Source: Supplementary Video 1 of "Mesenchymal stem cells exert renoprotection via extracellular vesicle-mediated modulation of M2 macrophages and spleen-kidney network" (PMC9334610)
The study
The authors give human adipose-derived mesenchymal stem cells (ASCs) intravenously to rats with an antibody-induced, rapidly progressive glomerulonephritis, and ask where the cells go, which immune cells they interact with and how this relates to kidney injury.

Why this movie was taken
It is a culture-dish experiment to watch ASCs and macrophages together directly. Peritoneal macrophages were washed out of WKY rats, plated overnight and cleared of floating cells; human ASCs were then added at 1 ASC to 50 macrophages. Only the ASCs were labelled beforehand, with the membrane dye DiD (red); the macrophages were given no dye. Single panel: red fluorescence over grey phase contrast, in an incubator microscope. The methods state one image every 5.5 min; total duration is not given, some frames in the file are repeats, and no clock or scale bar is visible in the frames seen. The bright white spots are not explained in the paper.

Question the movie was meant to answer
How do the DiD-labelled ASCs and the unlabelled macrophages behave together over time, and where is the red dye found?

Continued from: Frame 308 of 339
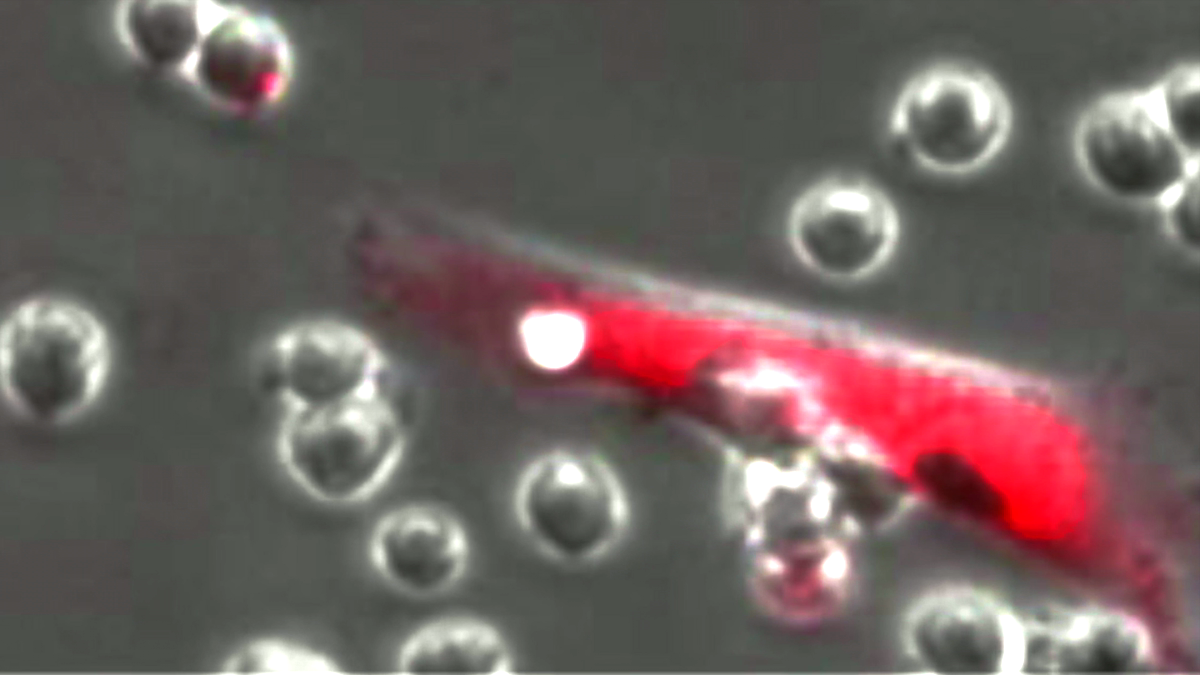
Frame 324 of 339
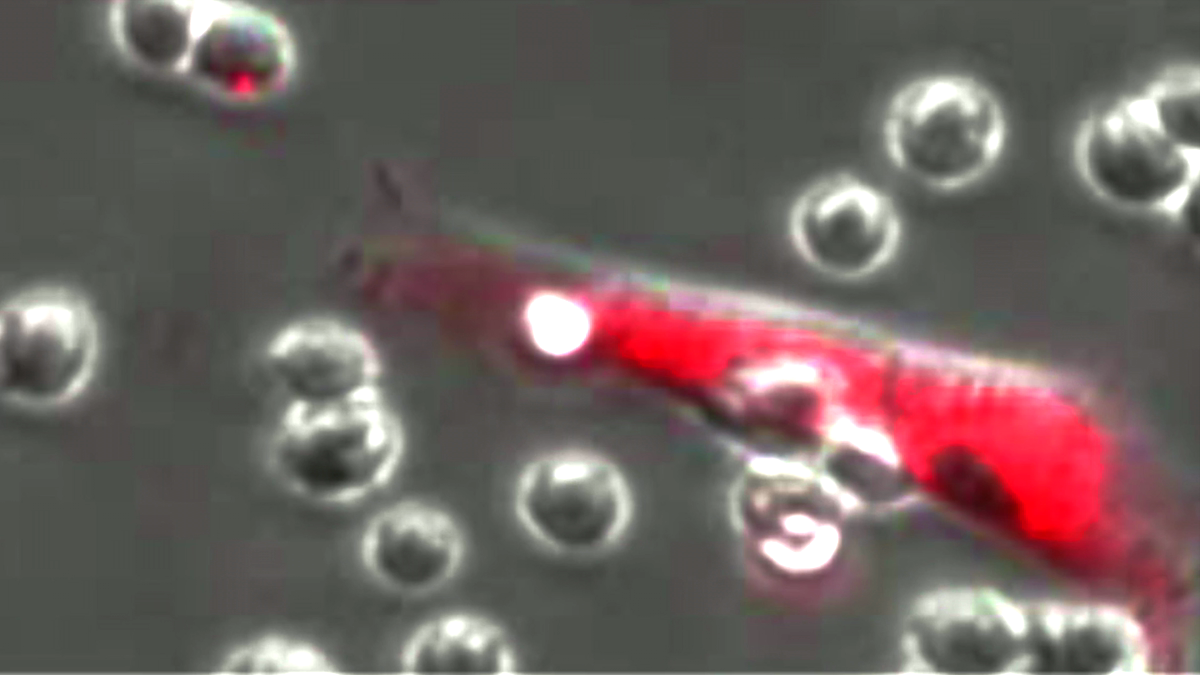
The macrophage and the DiD-bearing body at the flank close up again over two new images (about 11 minutes at the stated rate). The outer body first turns brightly refractile with a weak DiD fringe. It then lies against or within the almost unlabelled round cell as a horseshoe-shaped bright structure. The macrophage may be drawing the body in, but stacking would look the same. DiD surrounds the horseshoe as a dimmer, wider halo, while the total signal there falls only modestly. The dye therefore probably stays with this body as it moves out of focus, with glare hiding its centre. Whether it is a macrophage holding ASC membrane or a rounded, perhaps dying, cell or ASC fragment remains open.

The macrophage beyond the pointed tip elongates slightly against its partner and keeps a compact DiD spot at its edge, so it remains the firmest case of dye association.

The ASC's pointed end resolves into two slender prongs, probably actin-based probing. Its body stays spread and strongly labelled, with rounded cells still resting on its flank.

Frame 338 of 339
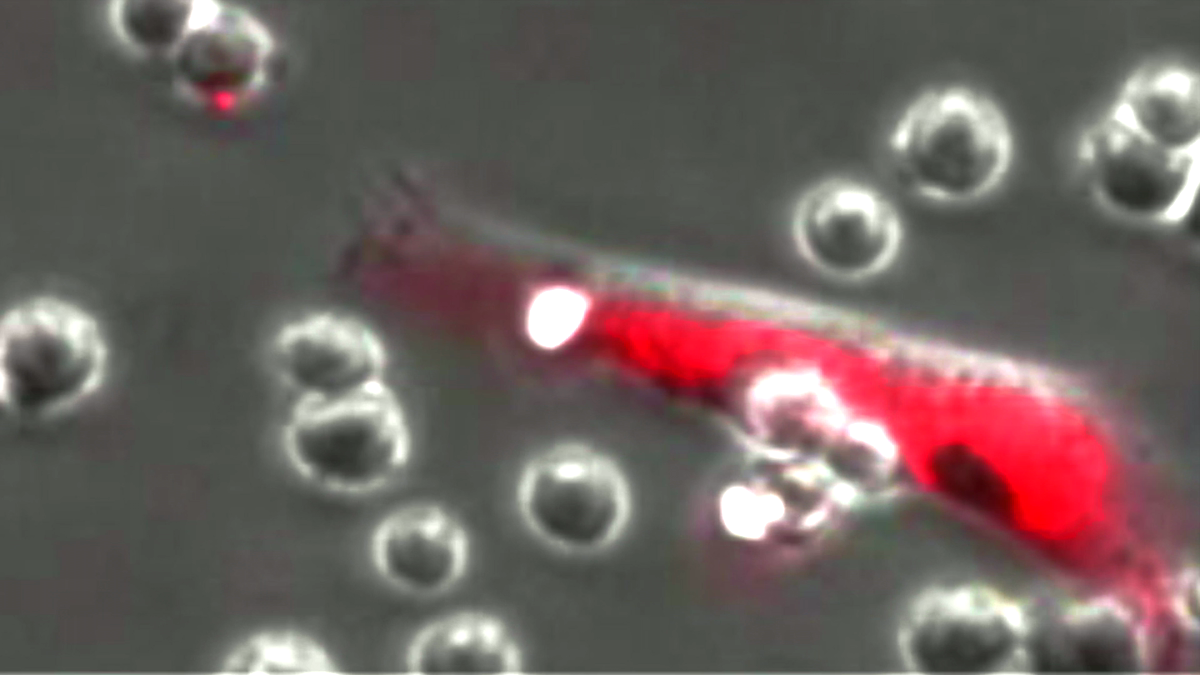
The macrophage at the ASC's flank has probably not engulfed the refractile body it seemed to be drawing in. Within one new image (about 5.5 minutes at the stated rate), the horseshoe becomes a compact, lobed bright body beside a granular, irregular macrophage. This weakens the drawing-in I suggested at frame 324; stacking or brief handling fits better, though focus also shifts. Diffuse DiD lies around these two bodies, with much weaker signal between them and the ASC, and it moves with them. It is therefore more likely their own out-of-focus dye than ASC membrane, but which of the two carries it is unresolved.

The macrophage beyond the pointed tip rounds up, with small irregular projections, perhaps ruffles or blebs. Its DiD spot now sits at or just outside its edge, favouring surface-bound membrane or a peripheral vesicle over a deep phagosome.

The ASC ends the sequence spread, strongly labelled and still probing with several fine fingers. Most DiD remains in it: macrophages repeatedly touched it and at least one probably acquired dye-bearing material, but neither the transfer route nor any change in macrophage function is shown.

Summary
A human ASC spreads, lengthens and remodels its edges among rat macrophages, which repeatedly touch it and in places probably climb onto it. At frame 1, DiD is essentially confined to the ASC, and macrophages already touch its flank. Through frame 144, macrophages gather and rearrange while refractile bodies move over the ASC; the DiD seen near them is mostly explained by overlap. At frame 156 the ASC retracts its side lobe and thread, leaving behind a macrophage without clear DiD. It lengthens from about 1.3 times its starting length at this point to roughly 1.5 times by the end, when its far end reaches the field's edge. A free DiD particle is visible by frame 82. By frame 240, a round, macrophage-like cell beyond the pointed tip carries DiD, probably the refractile body that had rested on that tip; it keeps the dye through frame 338 while concentrating it into a spot. A second DiD-bearing body lies at the flank, apart from the ASC, from about frame 240 onward; its identity is uncertain. The ASC remains spread and strongly labelled throughout, so no lethal attack is seen. The file holds 29 distinct images, each repeated for about 12 frames. At the stated 5.5-minute interval this is about 2.5 hours, if no images were left out.

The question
The movie answers partly. The macrophages make repeated, changing contacts with the ASC and gather most persistently at one flank (frames 1, 96, 171), while the ASC stays spread and active. In other work, macrophages engulfed apoptotic but not viable human MSCs [PMC4865731], and took bites from living human adipocytes [PMC4669775], so dye transfer without killing is plausible. DiD remains mostly in the ASC, but also marks a free particle (frames 82–227), a macrophage-like cell clear of the ASC (frames 240–338) and a rounded body or cell at the flank. The first cell shows dye association beyond overlap. Its spot lies at the edge at frame 338, so internalisation is unproven, and the pickup was not seen. Related dyes can pass between cells and persist in dead ones [PMC10353338], so DiD alone does not identify the route. One ASC cannot show how common this is, or whether macrophage function changes.

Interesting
1. The labelled cell appears just as a refractile body leaves the ASC's tip and the free DiD particle vanishes. The particle gave only about one-sixth of the cell's DiD signal, so the cell probably took most of its dye elsewhere, perhaps while resting on the ASC. Its dye then concentrates with little rise in total. Moderate confidence in the measurements, low in the route, because glare and focus affect the signal. Faster three-dimensional imaging with both cells labelled, plus ASC-conditioned medium and free-dye controls, would separate these.

2. Contact does not reliably label macrophages: the one opposite the cluster touches the ASC from frame 25 through frame 171, then separates by frame 192 without visible DiD. Transfer may need particular contacts or macrophage states. Moderate confidence in the observation, low in the explanation. Tracking many contacts, measuring dye per macrophage and blocking phagocytosis would test it.

3. The ASC elongates, retracts its side lobe and thread, and later bends while macrophages stay at its flank. It may be polarising or starting to migrate, with or without macrophage cues. High confidence in the shape change, low in its cause. Compare ASCs alone, with macrophages, and with macrophage-conditioned medium, using live actin reporters.

